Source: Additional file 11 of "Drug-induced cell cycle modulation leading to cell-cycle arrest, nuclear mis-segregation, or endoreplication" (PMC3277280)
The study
The authors made a two-colour fluorescent cell-cycle indicator, Fucci2, put it stably into cultured cell lines, and used time-lapse imaging and cytometry to examine how anticancer drugs affect the cell cycle.

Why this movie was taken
To follow individual cells for a long time in etoposide, an inhibitor of DNA topoisomerase II. The cells are NMuMG (normal mouse mammary gland epithelial line) in 1 µM etoposide, as labelled in the frame. mVenus-hGem(1/110), green, marks nuclei in S/G2/M; mCherry-hCdt1(30/120), called red in the paper but magenta in this file, marks nuclei in G1; both are present at the G1/S transition. Fluorescence is overlaid on a grey transmitted-light (DIC) image. Single panel, LCV100 microscope, 40x objective, one image every 27 min, 88 h in total. No clock or scale bar is visible in the first or last frame. When the drug was added relative to the first frame is not stated.

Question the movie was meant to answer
How does a cell kept in this drug behave over several days, judged by its marker colours, its nucleus and whether it divides?

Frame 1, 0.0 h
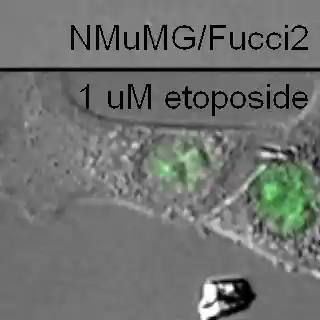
These mammary epithelial cells carry a readout of two ubiquitin ligases that take turns through the cell cycle. SCF(Skp2) destroys mCherry-hCdt1 in S and G2, so that reporter builds up in G1; APC/C(Cdh1) destroys mVenus-hGem from late mitosis through G1, so it builds up once APC/C(Cdh1) is switched off near S entry. An unperturbed cell accumulates mVenus until mitosis, then yields two daughters that lose it and regain mCherry. Etoposide traps topoisomerase II on cut DNA, and the resulting double-strand breaks are known to activate ATM/ATR checkpoint signalling that blocks mitotic entry. The movie asks whether a damaged cell waits, divides, dies, or leaves the cycle without dividing.

Both cells with visible nuclei are in S/G2: their nuclei contain mVenus-hGem and no clear mCherry, and both cells are flat, attached and joined at a border, so neither is in mitosis. The neighbour's stronger signal may mean it is further through S/G2, though expression could simply differ between cells. The dimmer nucleus is patchy, with gaps that are probably nucleoli excluding the reporter. Both nuclei are single and rounded, with no sign of fragmentation or death. Because the time of drug addition is unknown, this may not be an undamaged baseline.

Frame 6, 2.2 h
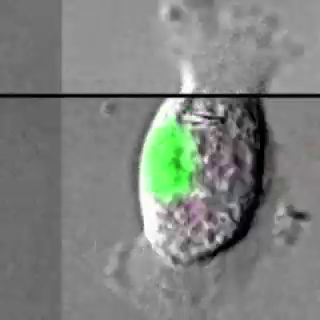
The brighter neighbour has divided, so etoposide had not blocked mitosis in this cell. It is still flat and mVenus-positive at 0.9 h, and by 1.3 h two rounded cells lacking mVenus-hGem replace it; one holds the needle-like inclusion that lay in the mother, supporting the lineage. Untreated cells of this line, filmed in the same study, also pass from flat to paired daughters within one sampling interval, so this mitosis was not obviously delayed. Loss of mVenus fits APC/C(Cdh1) reactivation at mitotic exit. The daughters then settle against the tracked cell, and faint mCherry-hCdt1 appears in two places within them, as expected in early G1. The mother may have been past the G2 checkpoint, or too lightly damaged to trigger it; its stronger starting signal fits a later position in the cycle.

The tracked cell remains in S/G2 as a single, undivided nucleus, and its mVenus has risen strongly, so APC/C(Cdh1) is still off. It could be progressing normally or already arresting in G2. The cell is compact at this moment, so part of the brightening could come from a thicker nucleus.

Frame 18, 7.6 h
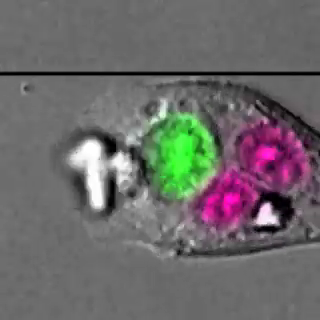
The two daughters have entered G1, each with one intact nucleus. Their mCherry-hCdt1 climbs gradually from faint traces to strong nuclear signal with no detectable mVenus-hGem, as expected when SCF(Skp2) activity is low and APC/C(Cdh1) remains on. The slow rise probably reflects synthesis and fluorophore maturation. They flatten and form clear borders, so division was completed and both survived it, though this does not exclude damage or a later G1 arrest.

The tracked cell also respreads by 3.1 h but stays in S/G2: its single rounded nucleus keeps mVenus and gains no clear mCherry, showing that APC/C(Cdh1) remains off. It neither rounds up for mitosis nor slips back to a G1 signature. This fits a G2 checkpoint, but 7.6 h is still compatible with ordinary S/G2. mVenus stays at least as bright in the spread cell as it was in the compact one, so the rise by 2.2 h was mostly real accumulation of the reporter. The refractile bodies now beside the cells carry no clear nuclear reporter signal, so they are not evidence that a followed cell has died.

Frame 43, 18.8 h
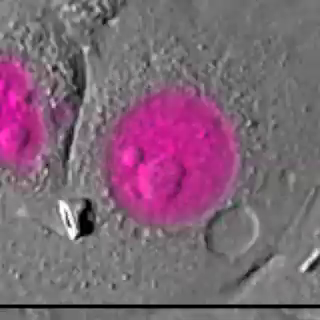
The tracked cell has left G2 without dividing and entered a G1-like state, probably with replicated, 4N DNA. Its mVenus-hGem weakens by 9.8 h, is faint at 10.3 h and gone by 10.7 h, always inside one nuclear outline in a spread cell, and faint mCherry-hCdt1 follows by 11.2 h. No rounding, sister cell or multi-lobed nucleus appears; failed mitoses in a companion recording at this dose leave clustered nuclear lobes, so a hidden one is unlikely. This fits APC/C(Cdh1) switching on in G2. In other damaged G2 cells, p21 starts this collapse to G1 and loss of cyclins A and B makes it irreversible [PMC12316910].

mCherry then climbs gradually through 18.8 h, so SCF(Skp2) is probably low and S phase is not under way. The nucleus reaches roughly three times its earlier area and shows large, probably nucleolar bodies. Growth and flattening could explain this without further replication. A large vacuole-like compartment swells beside it, then shrinks as the cell spreads.

A neighbouring nucleus carries mVenus from 13.4 h. It may be a daughter entering S phase, since the refractile inclusion lies nearby, but its lineage is uncertain. Another neighbour, strongly mCherry-positive and so in G1, presses close on the other side by 18.8 h.

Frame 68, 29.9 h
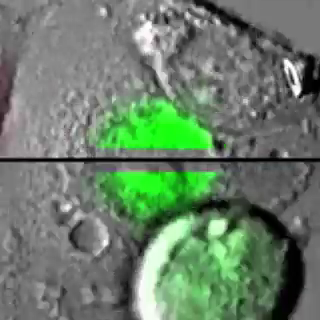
The tracked cell appears to re-enter S phase without having divided, the signature of endoreplication. Its mCherry-hCdt1 falls from about 19.2 h, both reporters are weakly present around 22 h, and only mVenus-hGem remains by 24.1 h. SCF(Skp2) has therefore probably become active while APC/C(Cdh1) has switched off. The earlier G1-like state, with endogenous geminin and CDK activity presumably low, could have relicensed replication origins, allowing a probably 4N nucleus to head toward 8N; DNA content is not measured here. Human RPE1 cells that collapsed from G2 to G1 after damage instead stayed arrested for up to 48 h [PMC12316910], so this cell has escaped that arrest. The nucleus remains single: the dark band across it is an image-tile seam. Part of its brightening at 29.9 h probably reflects compaction.

The G1 neighbour behaves differently. Its mCherry fades over about 19 to 25.5 h and is undetectable by 25.9 h, yet no mVenus builds up in its intact nucleus. It may have started S phase with little reporter expression, or stopped making reporter; the movie cannot tell. A refractile inclusion crosses the tracked nucleus and then travels with this neighbour, so it is a poor lineage marker.

Another neighbour, mVenus-positive, stays flat until 28.1 h, then rounds up with mVenus spread through its body. This suggests mitotic entry with nuclear envelope breakdown, though dying is not excluded.

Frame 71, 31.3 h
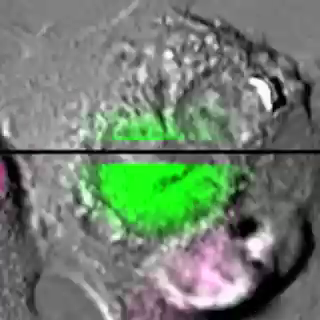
The adjacent cell completes mitosis, so the rounding noted at 29.9 h was mitotic entry rather than death. It stays round from 29.0 to 29.9 h, and by 30.4 h two rounded daughters lie where the single cell was. That is slower than the first neighbour's division, which passed within one interval, and may reflect difficulty resolving damaged or entangled chromosomes. The mother's diffuse mVenus-hGem has vanished within one sampling interval, as expected when APC/C destroys it at mitotic exit. mCherry-hCdt1 is faint in both daughters at first and clearly stronger by 31.3 h, marking early G1, while the one nearest the tracked cell begins to lose its rounded shape. Etoposide therefore still permits some divisions here a day into the recording, though this does not show that chromosomes segregated accurately.

The tracked cell stays flat and keeps strong mVenus, with no mCherry. This agrees with continued S/G2 after the skipped mitosis. Cells in the same dish thus diverge, perhaps through differences in damage or in cycle position when it occurred. The rounded body abutting its nucleus is the former G1 neighbour, a separate cell with its own nucleus and inclusion. Its faint mVenus lies only beside the bright tracked nucleus, so it is probably spill-over from that nucleus and not a sign of S phase.

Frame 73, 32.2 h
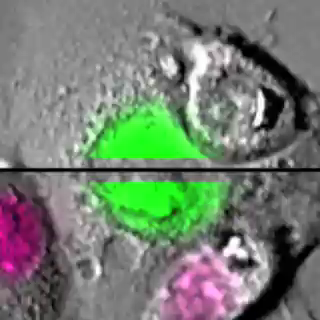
The tracked cell stays in its post-skip S/G2 state: it keeps strong mVenus-hGem with no mCherry-hCdt1, so APC/C(Cdh1) is still off and no second G1-like reset has begun. The cell remains flat, with mVenus confined to the nucleus, so it is not entering mitosis. Its nucleus now has an almost straight flank against the former G1 neighbour, which carries the refractile inclusion. That neighbour has drawn into a compact, sharply bordered shape and is probably pressing on the nucleus.

The neighbour's own nucleus still shows no convincing reporter of either kind, about 6 h after its mCherry disappeared. The faint mVenus at its edge lies next to the bright tracked nucleus and does not build up, as expected of spill-over. Whether it is rounding up under stress or merely being squeezed between cells is unresolved.

The new daughter nearest the tracked cell continues into G1, with mCherry somewhat stronger and mVenus still absent, though it has not fully respread. A neighbour with an intact, strongly mCherry-positive nucleus is also in G1.

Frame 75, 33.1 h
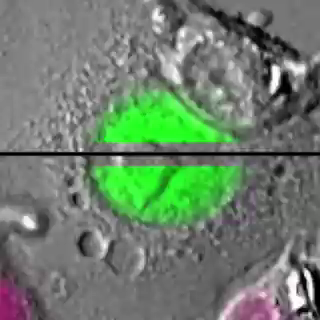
The tracked cell holds its post-skip S/G2 state: mVenus-hGem stays strong and nuclear with no clear mCherry-hCdt1, so APC/C(Cdh1) remains off. A dark groove crosses the lower part of the nucleus, shifting in position between frames, while mVenus fills both sides within one outline. It is probably the shaded edge of the large nucleolar body, whose paired bright and dark edges could be seen in this nucleus at 18.8 h and again at 25 to 27 h; it gives no sign of division. The cell remains spread, with smooth vacuole-like compartments in its cytoplasm that change shape within one sampling interval.

The former G1 neighbour loses its sharp, compact border by 32.6 h, and its rounded nucleus becomes visible, without clear reporter signal. This reversal argues against progressive death at this stage. It still abuts the tracked nucleus's flattened flank, consistent with local pressing.

The nearby daughter moves away from the tracked nucleus and respreads, extending a thin edge. Its mCherry looks dimmer, probably because the cell is thinner; mVenus remains absent, consistent with continuing G1.

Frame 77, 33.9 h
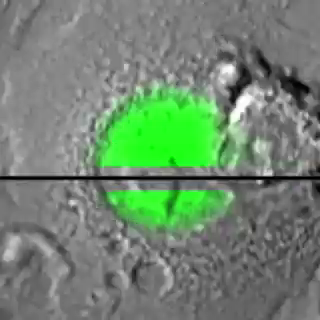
The tracked cell stays in its post-skip S/G2 state, with strong nuclear mVenus-hGem, no clear mCherry-hCdt1 and a flat body, so APC/C(Cdh1) is still off and mitosis has not begun. Its nucleus is being deformed locally: as the former G1 neighbour slides around it, the flank it leaves rounds out and the newly contacted side straightens. A dent that follows the neighbour supports pressing from outside and shows that the nuclear envelope yields within one or two sampling intervals.

The groove persists but turns steeper. Bright mVenus on both sides within one outline still favours a nucleolar edge inside the nucleus over division, and its changing angle probably means that the nucleolus shifts or the nucleus turns.

Weak mVenus patches appear over the neighbour at 33.5 h and remain at 33.9 h, on the side facing the tracked nucleus. They adjoin that bright nucleus, so spill-over is the likeliest source, and the neighbour still has no clear reporter signal of its own. The G1 neighbours leave the view as it follows the shifting cell, so their fate is unknown.

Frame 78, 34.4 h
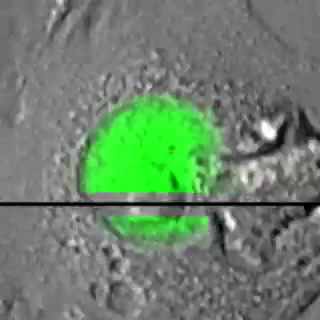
The tracked cell keeps its post-skip S/G2 state: one large nucleus holds strong mVenus-hGem with no clear mCherry-hCdt1, so APC/C(Cdh1) remains off, and the flat cell with its confined nuclear signal is not entering mitosis. The groove recedes instead of cutting through. Only a short slit remains clear, with mVenus around it, and the lower rim that was split at 33.9 h is now continuous. Such reversible change fits the moving edge of a nucleolus within an undivided nucleus and rules against progressive lobing, although the tile seam hides part of it.

The former G1 neighbour slides further around the nucleus and stretches out, while its refractile inclusion moves away from the nuclear edge. The flank it faced at 33.9 h rounds out again, and the signal is now notched and patchy lower down, where the neighbour meets the nucleus. Its cytoplasm probably overlaps or presses on the nuclear edge there. The weak mVenus patches over it mostly disappear as it shifts, as expected if they were spill-over from the tracked nucleus.

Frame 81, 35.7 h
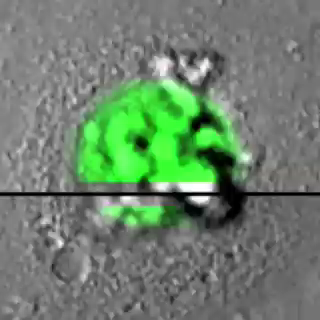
The former G1 neighbour is now dying, probably by apoptosis. It rounds up apart from the tracked nucleus by 34.8 h and breaks into highly refractile, bleb-like lobes by 35.3 h. By 35.7 h, compact refractile remnants, probably its own, lie over and around that nucleus. In apoptotic cells, caspases activate ROCK1, and actomyosin contraction drives this blebbing. No paired daughters appear, so mitosis is unlikely. The reversal at 33.1 h therefore did not mean it had escaped death. It dies about 9 h after losing mCherry-hCdt1, without ever building clear mVenus-hGem. That fits damage met on leaving G1 or in early S phase, or a failing cell no longer making reporter. Unrepaired etoposide breaks are a plausible trigger, but nothing here reports them.

The tracked cell survives beside it, still in its post-skip S/G2 state. Its cytoplasm stays flat and granular, and strong mVenus-hGem fills one rounded nuclear outline without clear mCherry-hCdt1. The new dark mottling is probably optical shading from the overlying remnants, although chromatin condensation cannot be excluded until they clear. Whether the cell is engulfing them or merely lies beneath them is unresolved.

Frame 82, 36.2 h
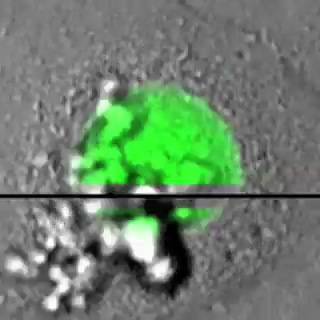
The dying cell's remnants are still moving across the tracked cell, which shows that they are only loosely held. Within one sampling interval they leave the upper and right side of the nucleus and gather at its lower edge, where a large refractile body lies beside a cluster of small, bead-like blebs. This further fragmentation fits apoptosis, although some beads could come from another dying cell. Such a quick shift suggests drifting or pushing on the surface more than settled engulfment, but uptake is not excluded.

The tracked nucleus becomes much more even where the remnants have left, with strong mVenus-hGem up to a smooth, rounded edge, while dark gaps persist mainly near the remaining fragments. This supports optical shading as the cause of the mottling at 35.7 h and weakens chromatin condensation. The surrounding cytoplasm stays flat and granular, and no clear mCherry-hCdt1 appears. The cell therefore remains in its post-skip S/G2 state, with APC/C(Cdh1) off, outliving its neighbour.

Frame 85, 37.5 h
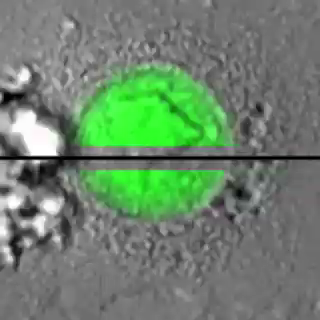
The tracked cell sheds its contact with the dead neighbour and remains in its post-skip S/G2 state. The apoptotic remnants slide off the nucleus by 36.6 h and lie beside it by 37.5 h, still refractile. Moving off as a group argues against settled engulfment by this cell, though the tracked cell may be crawling away from them. Once uncovered, the nucleus is a single, smooth, rounded body filled with mVenus-hGem, so the mottling at 35.7 h was optical shading rather than condensing chromatin.

A thin groove appears within the nucleus at 36.6 h, then lengthens and bends by 37.5 h without notching the outline. It now borders a broad, brighter patch, as the shaded side of a large nucleolar body would, so the nucleolus is probably reshaping or turning as the remnants retreat. Small vacuole-like structures gather in the cytoplasm on the opposite side.

With no clear mCherry-hCdt1, APC/C(Cdh1) is still off after more than 13 h of mVenus, which fits slow replication or a second G2 delay.

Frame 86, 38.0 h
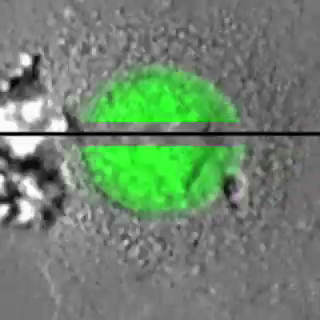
The tracked cell stays in its post-skip S/G2 state. Strong mVenus-hGem remains confined to one rounded nucleus without clear nuclear mCherry-hCdt1, so APC/C(Cdh1) is still off, and the flat, granular cytoplasm shows no mitotic rounding.

The nucleolar edge is mobile. The angled groove in the upper part of the nucleus has gone, and a slanted one now crosses the lower part on the same side, without splitting the outline. The whole nucleus may have turned, carrying its nucleolus along, as nuclei in cultured cells can when cytoskeletal motors pull on them; a nucleolus changing shape would look similar. Either reading weakens progressive lobing.

The scattered vacuole-like structures near that side are replaced by one compact body against the nuclear edge, probably by clustering or fusion. Its faint mCherry-like tint is too weak to interpret as cell-cycle signal. The dead neighbour's remnants look more finely fragmented and remain outside the nuclear border, with granular cytoplasm between, which again gives no sign of settled engulfment.

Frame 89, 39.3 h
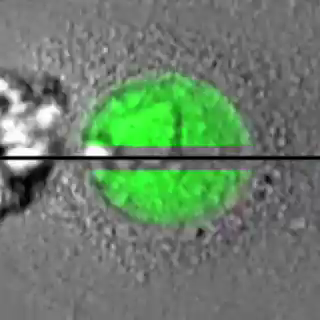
The tracked cell remains in its post-skip S/G2 state, with strong mVenus-hGem in one rounded nucleus, no clear nuclear mCherry-hCdt1 and no mitotic rounding.

It may now be taking up part of its dead neighbour. The refractile remnants reach toward the nucleus at 38.4 h, a small piece stands apart by 38.9 h, and by 39.3 h a compact bright body sits at the nuclear edge while the main mass stays behind. Epithelial cells can engulf apoptotic bodies and carry them toward the nucleus, so my earlier argument against engulfment is weaker; a fragment riding on the surface would look the same.

The groove within the nucleus keeps changing, from curved lines to a steep edge in the upper half, while the outline stays whole. The steep edge closes off a box-shaped area of brighter signal, which is probably the large nucleolar body seen in relief, turning or changing shape between samples.

The compact body on the opposite side has dispersed into small granules. Their faint mCherry-like tint lies outside the nucleus and could be reporter debris in lysosomes, but is not a G1 signal.

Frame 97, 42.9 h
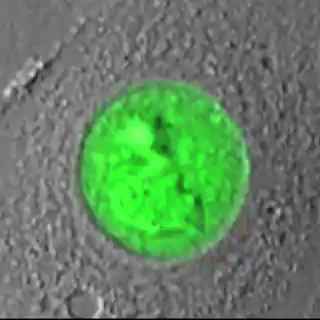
The tracked cell stays in its post-skip S/G2 state, nearly 19 h after it became mVenus-only. Strong nuclear mVenus-hGem without clear mCherry-hCdt1 means APC/C(Cdh1) is still off, which increasingly suggests slow replication or a second G2 delay. The nucleus looks larger and rounder once clear of the tile seam, but the seam may have hidden part of it, so growth is uncertain.

The piece of the dead neighbour at the nuclear edge now travels with this cell. It moves inward across the nucleus by 40.6 h, and what is probably the same body, a pale patch within the mVenus signal, shifts over it through 42.9 h, while the main remnants leave the view. This strengthens the case for engulfment, though a fragment stuck to the upper surface remains possible.

The groove becomes a jagged, branching set of lines without splitting the outline. Bright and dark edges together enclose an irregular body, which fits a large, lobed nucleolus better than a folded envelope; the darkest gaps beside the fragment may partly be its optical shadow. Granular cytoplasm extends further around the nucleus, probably through spreading.

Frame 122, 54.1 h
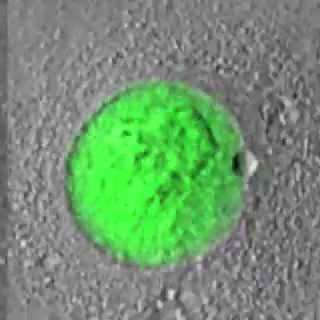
The tracked cell stays in its post-skip S/G2 state, now about 30 h after it became mVenus-only. mVenus-hGem remains confined to one rounded nucleus without clear nuclear mCherry-hCdt1 in every sample, so there is no sign that APC/C(Cdh1) has switched back on and no room for a hidden division. Such persistence favours a second G2 arrest or very slow replication; damaged human RPE1 cells spent about 20 h in G2 before collapsing to G1 [PMC12316910].

The nucleus enlarges only slightly. mVenus looks brighter from about 49 h, first on one side, but this follows the nucleus crossing into a brighter image tile, so it does not show renewed reporter accumulation. The broad grooves, probably edges of the nucleolus, give way to finer mottling, with one curved edge remaining by 54.1 h.

The dead neighbour's fragment stays over or against the nucleus until 51.4 h, lies just outside its edge at 51.8 h, and moves away by 52.3 h to join other debris. A stay of some 12 h fits uptake, but the quick departure would also suit a fragment stuck to the surface. The smaller refractile body at the opposite nuclear edge at 54.1 h lies among cytoplasmic granules and is probably a different structure.

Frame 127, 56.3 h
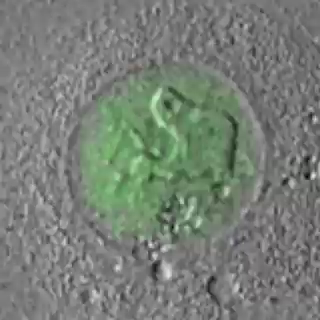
The tracked cell is leaving its second S/G2 state, again without dividing. After about 30 h of mVenus-hGem, the reporter begins to fade from about 54.5 h and drops steeply through 55.4 and 55.8 h to a weak residue at 56.3 h. Throughout, the cell stays flat and the single nuclear outline intact, so mitosis with envelope breakdown is very unlikely. The best explanation is APC/C(Cdh1) switching on and destroying the reporter, a second mitotic skip. Leakage through a ruptured envelope should have made the cytoplasm brighter, which is not seen, and bleaching would not start so abruptly. Clear mCherry-hCdt1 has not yet appeared, so a G1-like reset is not confirmed. If replication was completed, the nucleus may now be near 8N.

The nucleus broadens slightly. As mVenus fades, the grooves resolve into the long, curved outline of one large inner body, bright along one side and dark along the other, so they were probably nucleolar edges all along, partly masked by bright reporter. A granular cluster, perhaps overlying or engulfed debris, lies over the lower part of the nucleus from 54.9 h.

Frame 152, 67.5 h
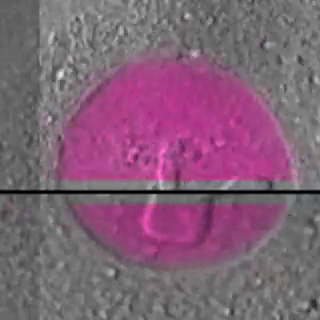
The tracked cell completes its second mitotic skip and enters another G1-like state. mVenus-hGem is no longer detectable by 56.7 h, when very weak mCherry-hCdt1 already fills the same single nucleus, and mCherry then climbs through 67.5 h. APC/C(Cdh1) is therefore probably on and SCF(Skp2) low, which confirms the reset left open at 56.3 h. The mCherry rise is slower than after the first skip: it was strong within about 6 h then, but is still weaker after 11 h now, perhaps because the reporter is diluted in a much larger nucleus or made more slowly. There is no sign yet of S-phase re-entry. This low-CDK state could license origins again, in a nucleus perhaps near 8N.

The nucleus gains roughly half again in area while mCherry brightens, so compaction cannot explain the stronger signal. Spreading and protein import could enlarge it without new DNA synthesis.

The inner outlines now trace a smooth, nearly closed body that branches and bends over hours, as a large nucleolus would. Granules leave the nucleus by 58.1 h, and a cluster lies over it again at 67.5 h, probably mobile cytoplasmic debris.

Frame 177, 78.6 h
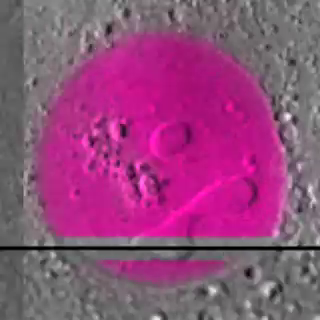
The tracked cell stays in its second G1-like state, now about 22 h after mCherry-hCdt1 first reappeared and roughly twice as long as the first. mCherry climbs until about 73 to 75 h, then changes little, as expected when synthesis and turnover come into balance. No clear mVenus-hGem appears, so APC/C(Cdh1) is probably still on, SCF(Skp2) low, and a second S-phase re-entry has not begun. This could be a lasting, p53/p21-type arrest or only a longer delay. The single nucleus grows by about a third, with no lobing or fragmentation.

The large inner body is remodelling: its upper arm narrows to a rod at 69.2 h and is a separate oval by 73.3 h, rounding further while a long lobe remains below. Such pinching and rounding supports a liquid-like nucleolus.

The granules cross the nucleus, reach its edge by 75.0 h and return by 76.8 h, without carrying the nucleolar bodies along. They are probably cytoplasmic vesicles or ingested debris.

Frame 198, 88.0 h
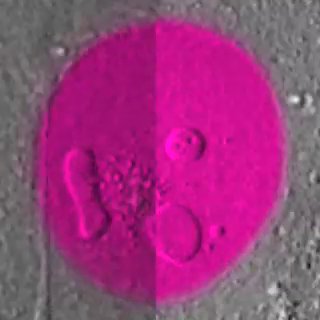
The tracked cell ends the recording still in its second G1-like state, about 30 h after mCherry-hCdt1 reappeared. mCherry stays strong and no clear mVenus-hGem returns, so APC/C(Cdh1) is probably still on, SCF(Skp2) low and a further S phase not begun. This duration favours a lasting arrest, probably through p53/p21, but the first G1-like state also ended in re-entry. The single nucleus gains little area and shows no fragmentation. Over 88 h this cell has skipped mitosis twice and survived, which fits endoreplication, though DNA content was not measured.

The long inner lobe has separated into two bodies by 81.7 h. One rounds, while the other stretches into a dumbbell, so a purely liquid nucleolus is too simple; chromatin attachments may hold it. The small round body gains dark internal spots, perhaps nucleolar cavities. The two larger bodies shift around the nucleus in the same direction, suggesting slow nuclear rotation, while the granules gather into one cluster and move separately. They therefore probably lie in the cytoplasm over the nucleus.

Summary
Fucci2 reports two alternating ubiquitin ligases. SCF(Skp2) removes mCherry-hCdt1 in S/G2, and APC/C(Cdh1) removes mVenus-hGem from late mitosis through G1. The tracked mammary cell begins in S/G2 and loses mVenus between 9.4 and 10.7 h while still flat and undivided. mCherry then rises, marking a G1-like state. From about 19.2 h mCherry falls, and by 24.1 h only mVenus remains, so the cell has probably re-entered S phase. It keeps mVenus for about 30 h, loses it again without dividing (54.5 to 56.7 h), and stays mCherry-positive to 88 h. In other cells, etoposide or similar DNA damage blocks mitosis in G2, and p53/p21 with APC/C(Cdh1) then drives exit to a G1-like state [PMC5418196, PMC12316910]. The low-CDK state that follows could relicense origins, so the nucleus enlarges more than tenfold in area over the recording instead of being shared between daughters. Neighbours behave differently: one divides by 1.3 h, another by 30.4 h after a slower mitosis, and a third leaves its mCherry-positive G1 state by 25.9 h, never builds clear mVenus, and probably dies by apoptosis at 34.8 to 35.7 h.

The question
This cell survives 88 h without dividing and alternates S/G2, G1-like, S/G2, G1-like within one growing nucleus. The movie answers this clearly for marker order, survival and a persistently single nucleus. In both skips (9.4 to 10.7 h and 54.5 to 56.7 h) mVenus fades over several consecutive samples inside an intact outline, with no rounding, and mCherry then fills the same nucleus. Failed mitoses in a companion recording at the same dose leave lobed or multiple nuclei, which this cell never shows. Endoreplication is only partly shown, because DNA content was not measured. The fate is not typical: by the authors' account most cells of this line at 1 µM entered mitosis and mis-segregated, and even at 3 µM few went through several endoreplication cycles. The untreated companion culture keeps dividing and fills its field, which supports a drug effect, but one followed cell with an unknown drug-addition time cannot prove cause.

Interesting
1. The second mVenus phase lasts about 30 h, then ends within roughly 2 h. This could mean slow replication followed by a switch-like APC/C(Cdh1) activation after G2 arrest. The timing is firm, the mechanism a guess. Live PCNA, a CDK2 sensor and p21 reporters, plus p21 or Cdh1 knockdown, would test it.

2. A large inner body, probably the nucleolus, persists through both mVenus phases, where its shaded edges look like grooves, and then separates, rounds up or stretches into a dumbbell from 67.5 to 88 h. This could reflect altered rDNA transcription or chromatin tethering. I am fairly confident it is nucleolar, since the same edges resolve into an oval body in a companion recording at 3 µM, and unsure why it changes. Live fibrillarin or NPM1 labelling with H2B, rRNA-synthesis assays and drug washout would help.

3. A fragment of the dead neighbour seems to travel with the tracked cell from about 39 to 52 h, then leaves the nucleus quickly. A cell skipping mitosis may still engulf debris, but confidence is low, because surface attachment looks similar. Confocal z-stacks with membrane and lysosome dyes, and blocking phosphatidylserine recognition, would distinguish them.

